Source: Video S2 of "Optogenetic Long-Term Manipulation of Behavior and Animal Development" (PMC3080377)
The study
The authors express variants of the light-gated cation channel channelrhodopsin-2 (ChR2) in muscles or neurons of living C. elegans, and test how light pulses given to them affect body length, locomotion and larval development.

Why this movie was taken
It is an example of the test in cholinergic motorneurons, the neurons that signal to body muscle with acetylcholine. They carry the slow variant ChR2(C128S), tagged with YFP. Blue light (450–490 nm, 1 s, 0.01 mW/mm²) is used to open the channel and yellow light (565–595 nm, 1 s, 2.5 mW/mm²) to close it. The body length tests used young adults, in the unc-49(e407) mutant background (no muscle GABA-A receptor); the caption does not name the strain, so this is likely but unsure. Single view of a whole worm on agar; the YFP is not the readout. The paper does not explain the green background. Stated rate 15 frames per second; many frames in the file are repeats. No scale bar or clock is visible in the frames supplied.

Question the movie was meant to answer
Do the worm's body length, posture or movement change with the blue and yellow light pulses, and if so, how and for how long?

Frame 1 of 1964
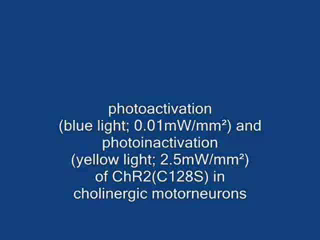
The system is the circuit that drives crawling in *C. elegans*. Cholinergic motorneurons along the nerve cord release acetylcholine onto body wall muscle. In wild-type worms they also excite GABA neurons that relax the opposite muscles, so contraction alternates between dorsal and ventral sides and bends travel along the body. The muscles pull against a pressurised, elastic body, so if both sides contract together the worm should shorten rather than bend. If this animal is the likely *unc-49* mutant, its muscles cannot sense that GABA brake, and forced acetylcholine release should shorten it more.

Here the cholinergic neurons carry ChR2(C128S). From other work, this mutation greatly slows channel closing, so a brief blue pulse leaves channels passing cations and depolarising the cell long after the light ends. Because open channels accumulate, dim light can suffice; yellow light drives them shut. The card's 0.01 mW/mm² for activation against 2.5 for inactivation fits that design. The test is whether a brief pulse can hold the neurons, and so the muscles, active, and whether yellow light releases them.

The opening frame is only the title card. No worm is visible, so its resting posture, length and movement, the baseline for any response, are still unknown.

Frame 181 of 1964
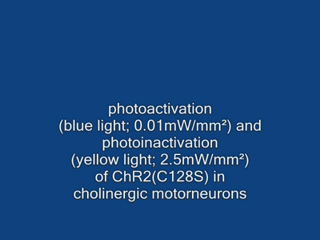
The worm has still not appeared: the title card stays up through frame 181, so nothing about the motorneurons, muscles or posture can be read yet. Because many pictures in the file are repeated, dividing frame numbers by the stated 15 per second would overstate times. This stretch is neither a dark baseline nor a light exposure, and the time spent on it should not count toward how long any response lasts.

What the first worm frames must supply is the resting state. An animal whose cholinergic neurons are under normal control should be extended and able to pass bends along its body. If it is already short or stiff before any blue pulse, that could mean channels opened earlier by stray light, which is plausible for a variant this slow to close and this sensitive to dim light, or it could reflect the uncoordinated movement expected of an *unc-49* mutant.

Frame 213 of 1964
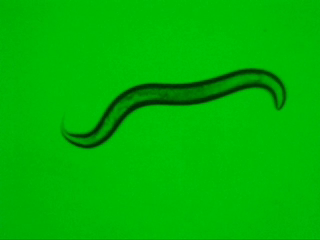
The motorneurons are holding dorsal and ventral muscles in opposition along the body. The worm, now in view, lies extended in a smooth S, with bends that switch side from the thin, whip-like tail through the midbody to the strongly hooked, blunter end, probably the head. Each bend needs muscle on its inner side to be shorter than on its outer side, so acetylcholine drive is probably still patterned rather than forced on everywhere at once. General contraction would be expected to shorten and thicken the body, and nothing here suggests that, although there is no earlier length to compare.

The posture does not exclude *unc-49*: in other work, worms lacking this GABA receptor can still form bends, and shorten most clearly when touched. No light label is visible, so this looks like a resting state but cannot be confirmed as one. A single posture also cannot show whether the bends are travelling.

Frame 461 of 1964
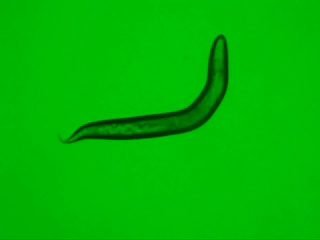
The blue pulse drives the cholinergic motorneurons to activate muscle on both sides of the body at once, turning crawling into a rigid, shortened hold. Before the light, bends pass from the blunt end toward the whip-like tail, covering about a fifth of the body length each second and equally deep on both sides in the midbody. This is forward crawling, which supports the blunt end as the head and the earlier posture as a true resting state. The "Blue Light On" label spans about 30 frames for a stated 1 s pulse, so times here are counted at about 30 file frames per second. Shortening begins a fraction of a second after the label appears and reaches about 14% before it goes. The body settles at about 15% short and only a few percent wider, with the rear nearly straight behind one fixed bend. Part of that bend lies where the body was curved the opposite way before the pulse, so uneven muscle tension probably formed it rather than simply freezing the old bend.

The label is gone by frame 341, yet length and posture barely change through frame 461, about 4 s later. ChR2(C128S) channels left open probably keep acetylcholine flowing to muscle. A light-avoidance response fits poorly, since it should produce movement rather than sustained contraction. Lack of GABA relaxation may deepen the shortening, but the movie cannot show this.

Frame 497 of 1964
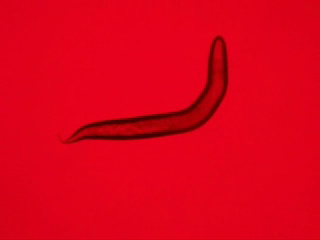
The body wall muscles are still contracted on both sides, and the worm has not resumed crawling. From head to tail it keeps the same short shape and single fixed bend; only the head tip shifts slightly, too little to count as release. The hold has now lasted about 5 s since the blue label was gone, which fits ChR2(C128S) channels still passing current and the motorneurons still releasing acetylcholine.

The illumination changes abruptly near frame 473, probably a filter switch in preparation for, or as part of, the yellow pulse. With no label visible, the movie does not yet show that closing light has reached the neurons. If it has, a little under 1 s has not visibly relaxed the worm. Channel closure need not appear at once as lengthening, because acetylcholine release must fall and muscle must relax before the elastic, pressurised body can extend. If it has not, this is simply more of the held state.

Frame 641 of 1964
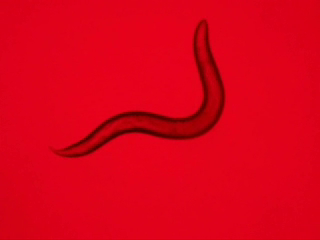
The yellow pulse releases the motorneurons from their forced activity, and the worm lengthens and regains alternating bends. It stays short and stiff until "Yellow Light On" appears near frame 585. Within about 0.3 s of the label, at frame 593, the head tip curls and the neck, midbody and tail also begin to bend, so release starts along the whole body at about the same time. Over roughly the next 0.8 s the body slims and lengthens by almost 20%, returning to its length before the blue pulse. The label settles the earlier uncertainty: the illumination change near frame 473 was not the labelled yellow pulse, so the hold lasted about 8 s after the blue label disappeared.

Yellow light probably shut the open ChR2(C128S) channels, so the neurons repolarised and acetylcholine release fell. As muscle tension dropped, pressure and the elastic cuticle could re-extend the body. Spontaneous channel closure at just this moment is less likely after so steady a hold, though there is no control without yellow. From frame 617 to 641 the rear bends shift slightly tailward, suggesting that forward waves are restarting, with little travel so far.

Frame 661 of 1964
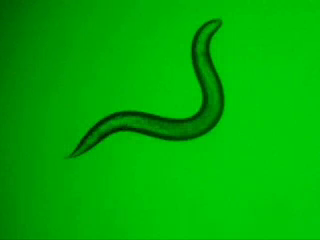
The motorneurons have gone back to patterned drive, and the worm is crawling forward again. The head forms a new bend to the opposite side. The whip-like tail slides forward along the path the body had just occupied, by roughly 7% of body length, while the rear bend shifts tailward along the animal. This strengthens the earlier, tentative reading that forward waves were restarting. Dorsal and ventral muscles must again be contracting in turn, which fits most ChR2(C128S) channels having closed, so acetylcholine release follows the circuit rather than the light.

Body length is unchanged within rough estimate, so the release has held. Most of the movement happened while the illumination was interrupted, around frames 648–654, so its exact course is hidden. The returning light carries no label and causes no visible shortening, but the worm has been clearly visible in it for only a fraction of a second, too little to rule out renewed channel opening.

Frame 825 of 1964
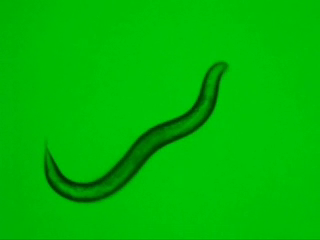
The motorneurons keep driving patterned forward crawling for about 5.5 s, so the yellow-light release is lasting. The large bend behind the head passes through the midbody and reaches the tail, while the head swings to each side and sends new bends backward. The bends travel at roughly 10–15% of body length per second, however, clearly slower than before the first blue pulse. Because the whole worm turns and shifts in the field against its crawling direction, the dish was probably moved to recentre it, and its displacement does not give its speed.

Body length stays at or slightly above the previous estimate. The earlier worry about renewed channel opening is now weaker: the unlabelled light has not brought back the contraction, so too few ChR2(C128S) channels are probably open to override the circuit.

The waves are uneven. One opposite-side bend stays so shallow that the midbody is nearly straight between two same-side bends. This worm made midbody bends of similar depth on both sides before the pulse, so missing GABA relaxation alone is a poor explanation. A little leftover channel current or ordinary variation in crawling remains possible.

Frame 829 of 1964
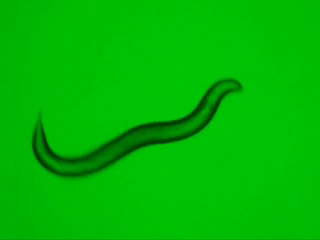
The motorneurons keep their patterned drive, but only the head shows a clear muscle action in this interval of little more than a tenth of a second. The head tip curls further, by roughly 45° relative to the neck, toward the side it was already bent to. Head motorneurons and muscles on that side are probably deepening the bend that forward crawling would next pass back along the body.

The rest of the worm swings round by about 15° almost as a unit, while its bends stay at nearly the same places along the body. A worm crawling on agar normally pushes its bends tailward and slides along its own track, so this swing is poorly explained by a muscle wave. It was more likely caused by the dish being moved by hand or a gap in the recording, though a sideways slip is possible.

Body length is unchanged within rough estimate, and no light label shows. The muscles therefore remain released, with no sign of renewed contraction on both sides.

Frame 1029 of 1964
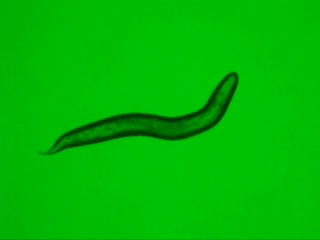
The cholinergic motorneurons answer a second blue pulse by again forcing muscle on both sides of the body to contract, and crawling stops. At frame 862, as "Blue Light On" appears, the worm is still at full length with alternating bends. Shortening begins within about 0.2 s, and by frame 896 the label is gone and the worm is about 16% shorter and slightly wider. The rear bend has flattened and the opposite head bend is gone.

A bend then deepens just behind the head until about frame 929, at a site that was curved the opposite way when the pulse began. It is therefore not simply the old wave frozen in place, and probably reflects stronger tension on one side. After that the posture barely changes, so the shortening has lasted about 4.5 s.

The shortening is close to that after the first pulse, so yellow light left the neurons and muscles able to respond again. In other work, C128S channels can enter long-lived desensitised states after closing, which hinder immediate reopening (PMC5794093). Here enough channels probably reopened to give nearly the full effect. This repeat, timed to the pulse, argues against a chance pause and supports the view that the unlabelled light alone does not open enough channels.

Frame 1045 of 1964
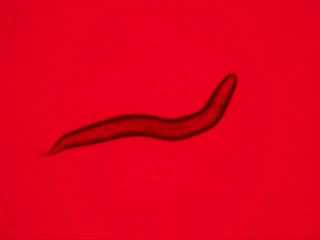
The muscles on both sides stay contracted, and the worm does not crawl or lengthen. The tail, the shallow midbody bends and the deeper bend behind the head hold the same shape, and body length is unchanged within rough estimate. The shortening has now lasted about 5 s since the blue label was gone, which fits ChR2(C128S) channels still depolarising the motorneurons and sustaining acetylcholine release.

The illumination switches near frame 1037 without a label, as it did before the first labelled yellow pulse. Then, the worm stayed stiff for almost 4 s in the switched light, so this is probably again preparation for the yellow pulse, with too little channel closing to release the muscles. The quarter second seen since the switch is too short to test that here. A lasting hold now, followed by lengthening when the yellow label appears, would support it.

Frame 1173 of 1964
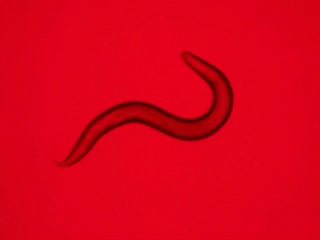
The yellow pulse again releases the motorneurons from forced activity, and the muscles let the worm lengthen and bend. Through frame 1130 the worm stays short and stiff, about 3 s after the unlabelled light switch and about 8 s after the blue label disappeared. This hold supports the earlier guess that the switched light alone closes too few ChR2(C128S) channels.

Head, neck, midbody and tail all start to change about 0.4 s after "Yellow Light On" appears. By frame 1152 the worm has lengthened by roughly 8%, and its bends are deeper. By frame 1173 it is slimmer and about 20% longer than in the hold, with the head curling strongly toward the side it was already bent to. Probably the channels shut, acetylcholine release fell, and pressure and cuticle re-extended the body as opposing muscles regained unequal tension. A second release timed to yellow makes spontaneous closure less likely.

The rear bend spreads toward the tail, but there is too little travel to show sustained forward crawling yet.

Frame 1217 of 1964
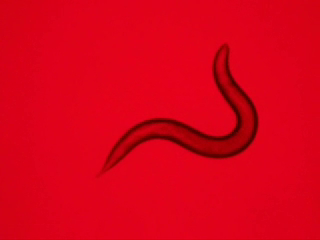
The motorneurons are back to driving dorsal and ventral muscle in turn, and the worm resumes slow forward crawling, which the previous note could not yet show. The head comes out of its strong curl within about half a second and forms a shallow bend to the opposite side. It briefly straightens, then bends that way again as the muscles on the two sides trade dominance. From about frame 1195, the larger bends stay almost in place on the agar while the head and the straightened tail slide forward by roughly 5% of body length. The bends are therefore moving tailward along the animal, pushing it forward, but at only about 5% of body length per second, far slower than before any light pulse.

Body length is unchanged within rough estimate, so the second release is holding, as the first did. Most ChR2(C128S) channels have probably closed, leaving the circuit in control of acetylcholine release. The earlier whole-body shift, up to about frame 1188, came with little change in the rear bends and was probably partly dish movement, so it is not counted as crawling.

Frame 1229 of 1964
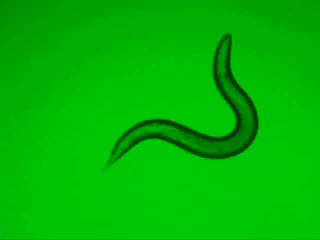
The motorneurons keep driving dorsal and ventral muscle in turn, and the worm continues its forward crawl without a break. Head and tail each slide forward by roughly 3–4% of body length in about 0.4 s, while the main bends stay almost in place on the agar. Each bend therefore shifts tailward along the animal. The head reaches further beyond its shallow bend, and the tail follows the body's track, which strengthens the reading that crawling has resumed.

The illumination switches back without a label, with a brief dark gap near frame 1225, as it did after the first release. The faint tail outline advances through the change, and body length is unchanged within rough estimate. ChR2(C128S) channels have probably stayed mostly closed, although this moment in the returned light is too short to test for reopening. The earlier 5.5 s of crawling in this light makes prompt contraction unlikely without another blue pulse.

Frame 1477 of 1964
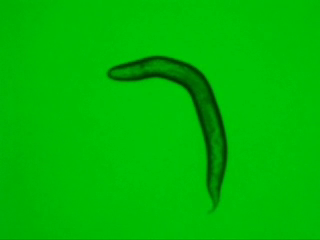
A third blue pulse again drives the cholinergic motorneurons to contract muscle on both sides of the body, ending about 6 s of slow, interrupted forward crawling. After a whole-body turn that is probably partly dish movement, the tailward waves almost stall for about 2 s, from about frame 1265 to 1330, while only the head keeps swinging. The head then bends to one side and the other, and the midbody bend passes toward the tail at full body length. The unlabelled returned light therefore again fails to shorten the worm by itself, as the previous note expected.

"Blue Light On" appears near frame 1413. By frame 1436 the worm is already about 15% shorter and its rear bend is opening. By frame 1477 the label is gone and the worm is about 16% shorter than when crawling. The rear body is nearly straight and the opposite head bend has gone, leaving one main bend behind the head, on the same side as after the first two pulses. ChR2(C128S) channels have probably reopened, with no loss in the size of the contraction. The slow waves before the pulse may still reflect tiring or leftover current. How long this contraction will last is not yet shown.

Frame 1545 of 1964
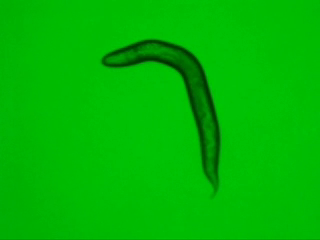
The cholinergic motorneurons still hold muscle on both sides of the body contracted, so the third blue pulse, like the first two, outlasts its light. Over about 2 s with no blue label visible, body length stays unchanged within rough estimate. The single bend behind the head and the nearly straight rear body keep their shape, and no bend travels toward the tail. ChR2(C128S) channels probably remain open, keeping the neurons depolarised and acetylcholine flowing without a visible decline.

The whole worm drifts and turns by a few degrees almost as a unit, with only slight shape changes at the tail. Without a travelling bend, this is poorly explained as crawling, and is more likely dish movement. It does not count as release.

This begins to answer the previous note's question about duration, but this third hold has so far been followed for less time than the earlier ones.

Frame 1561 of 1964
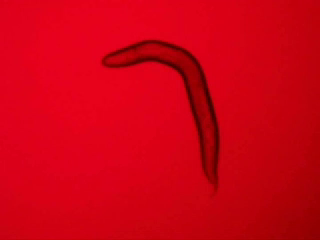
The muscles on both sides of the body stay contracted, and the worm neither lengthens nor crawls. Over about half a second, the head, the single bend behind it and the nearly straight rear body keep the same outline and position, and body length is unchanged within rough estimate. The third hold has now lasted about 4 s with no blue label visible, which fits ChR2(C128S) channels still depolarising the motorneurons and sustaining acetylcholine release. The slow drift seen before has also stopped for now, in keeping with dish movement rather than crawling.

The illumination switches between frames 1548 and 1558 without a label, as it did before both yellow pulses; the fainter tail tip afterwards is lost contrast, not shortening. Twice the worm stayed stiff for 3–4 s in this switched light, so it probably closes too few channels to release the muscles. The fraction of a second seen here cannot test that. Another hold lasting until the yellow label appears would.

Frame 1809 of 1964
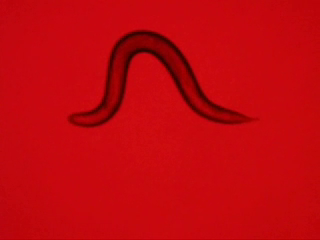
A third yellow pulse releases the motorneurons, and the worm returns to full length and crawls slowly forward, completing a third contraction-and-release cycle. Before it, the worm stays short through about 4 s more of the switched light, so the hold lasts roughly 8 s with no blue label visible. This supports the earlier guess that switched light alone closes too few ChR2(C128S) channels. During the hold the whole body turns by about 30° with its bend angle unchanged, probably through dish movement.

At frame 1685, with "Yellow Light On" showing, the worm is still stiff. All body regions begin to change about 0.4 s later, and by frame 1726 the worm is about 20% longer, slimmer and bent in alternation, as expected when acetylcholine release falls and muscle tension drops. The head then bends to the opposite side. From frame 1768 to 1809, head and tail slide forward by about 7% of body length while the main bend stays in place on the agar, so dorsal and ventral muscles are alternating again.

The third contraction and re-extension match the earlier ones in size, so they show no obvious fatigue, though a no-yellow control is still missing. The bends now travel at only about 2–5% of body length per second, so crawling has recovered less fully than length.

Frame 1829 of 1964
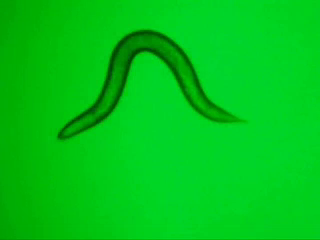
The motorneurons keep driving dorsal and ventral muscle in turn, and the worm continues crawling forward after its third release. Over about 0.7 s, the tail slides forward by roughly 5% of body length while the main bend stays almost in place on the agar, so that bend shifts tailward along the animal. The head advances too. Between frames 1822 and 1829 its bend straightens and the tip swings by about 30° toward the inner side of the main bend. Head muscle on that side is probably taking over from the opposite side, as in ordinary crawling. The swing is already visible in the dim light of frame 1826, so it need not be a response to the returned light.

The switched light lasts through frame 1822, and the other illumination returns only now, unlabelled. Body length is unchanged within rough estimate, so most ChR2(C128S) channels probably remain closed, although a fraction of a second is too short to test reopening.

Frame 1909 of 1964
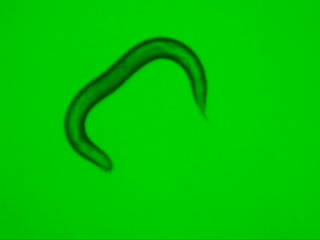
The motorneurons keep driving dorsal and ventral muscle in turn, and the worm continues crawling forward in the returned light. The head first straightens, then curls quickly toward the inner side of the main bend between frames 1869 and 1896. By frame 1909 its tip has begun to uncurl, while the deepest part of that bend lies farther back, as when neck muscle takes over a contraction begun in the head. Meanwhile the main bend moves into the rear body, the opposite bend at the tail disappears, and the tail is drawn forward. The bends travel at about 7–8% of body length per second, still well below the speed before the first pulse.

The opposite-side bend behind the head again flattens, leaving the midbody nearly straight between two same-side bends. The similar pattern at frame 825 makes a one-off irregularity less likely. Missing GABA relaxation alone cannot explain it well, because before the first pulse the same worm bent about equally deeply to both sides. Leftover channel current, a lasting side bias and normal steering remain possible.

Body length is unchanged within rough estimate over almost 3 s with no light label visible. This supports the earlier view that too few ChR2(C128S) channels reopen in this light to force contraction.

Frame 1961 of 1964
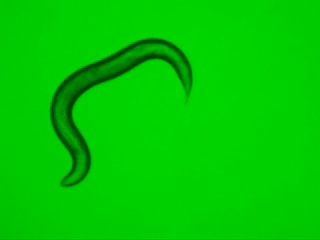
The motorneurons keep alternating drive between the two sides, and the worm crawls slowly forward to the end of the movie. The head uncurls, is straight by about frame 1926, then bends steadily to the opposite side, its tip swinging through more than 90° as opposing head muscles take over. The previous bend now lies farther back along the animal. Early on, the whole body also shifts with its bends, probably partly slip or dish movement. From frame 1926, tail and head advance while the main bends stay nearly fixed on the agar, as in crawling.

The opposite-side midbody bend remains shallow, but the deep new head bend shows that head muscle on that side can contract strongly. Whether this bend would weaken as it travels is not shown.

Body length is unchanged within rough estimate, more than 4 s into the returned, unlabelled light. The third release therefore persists, probably because most ChR2(C128S) channels remain closed and the circuit again controls acetylcholine release. The bends still move at less than a third of their speed before the first blue pulse, so full length has returned but full crawling speed has not.

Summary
Cholinergic motorneurons drive crawling by releasing acetylcholine onto dorsal and ventral muscle in turn, so bends travel along a pressurised, elastic body. The light labels span about 30 file frames for a 1 s pulse, so times here use about 30 frames per second. After the title card, from about 7 s, the worm crawls at full length. Three blue pulses (labelled from about 10, 29 and 47 s) each make both sides contract together, starting within a few tenths of a second. The worm becomes about 15–16% shorter, its bends mostly flatten and crawling stops. Each hold lasts about 8 s after the blue label disappears, probably because ChR2(C128S) channels stay open and the neurons keep releasing acetylcholine.

Yellow pulses, labelled from about 19.5, 38 and 56 s, release the worm. All body regions start to relax about 0.3–0.4 s after the label appears, and full length returns within about 1.3 s. Forward crawling then resumes, but with slower bends than before any pulse, and after the second release it almost stalls for about 2 s. The channels probably close, acetylcholine release falls, and pressure and cuticle re-extend the body. Unlabelled switches in illumination neither contract nor release it.

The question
Yes: length, posture and movement all change. Blue shortens and immobilises the worm; yellow restores length, alternating bends and slower crawling. Frames 341–585, 889–1133 and 1441–1685 show the holds. Frames 585–661, 1133–1217 and 1685–1809 show the releases. Frames 1045 and 1545 against 641 and 1961 show the length difference.

The movie clearly shows the repeated, reversible response in this worm. It answers "how long" only partly, because yellow ends every hold before it can fade. In the companion movie with the channel in command interneurons, a worm given blue and yellow light keeps bending and shortens only about 4% after the first blue pulse, so light alone is an unlikely cause of the rigid hold. Without a no-yellow control, a ChR2-negative worm or confirmed genotype, the channel mechanism and the role of missing GABA relaxation remain inferred.

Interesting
1. Length recovers fully but wave speed does not. Bends travel at about 22% of body length per second before the first pulse, about 10–15% after the first release, and mostly 2–11% after the second and third. Leftover channel current, tired synapses or muscle, or ordinary slowing could explain this. I am confident of the slowing in this worm, unsure of its cause. Test with longer yellow pulses, longer rests and ChR2-negative worms.

2. Every hold bends to the same side behind the head, and the three held shapes are alike. Part of each bend lies where the body was curved the other way just before blue, so it is not simply the old wave frozen in place. Acetylcholine drive or channel expression may be stronger on one side, although the head was at a similar phase each time. Confidence is moderate for the bias, low for the cause. Test by timing pulses to different wave phases while imaging muscle calcium on both sides.

3. After the pulses, midbody bends to the opposite side are shallow or absent (frames 825, 1397, 1909, 1961), though bends were about equally deep on both sides before the first pulse. Missing GABA relaxation alone therefore does not explain it; leftover current, the side bias above or steering could. Confidence is moderate for the pattern. Test by comparing curvature before and after pulses in wild-type and *unc-49* worms, with and without functional ChR2.

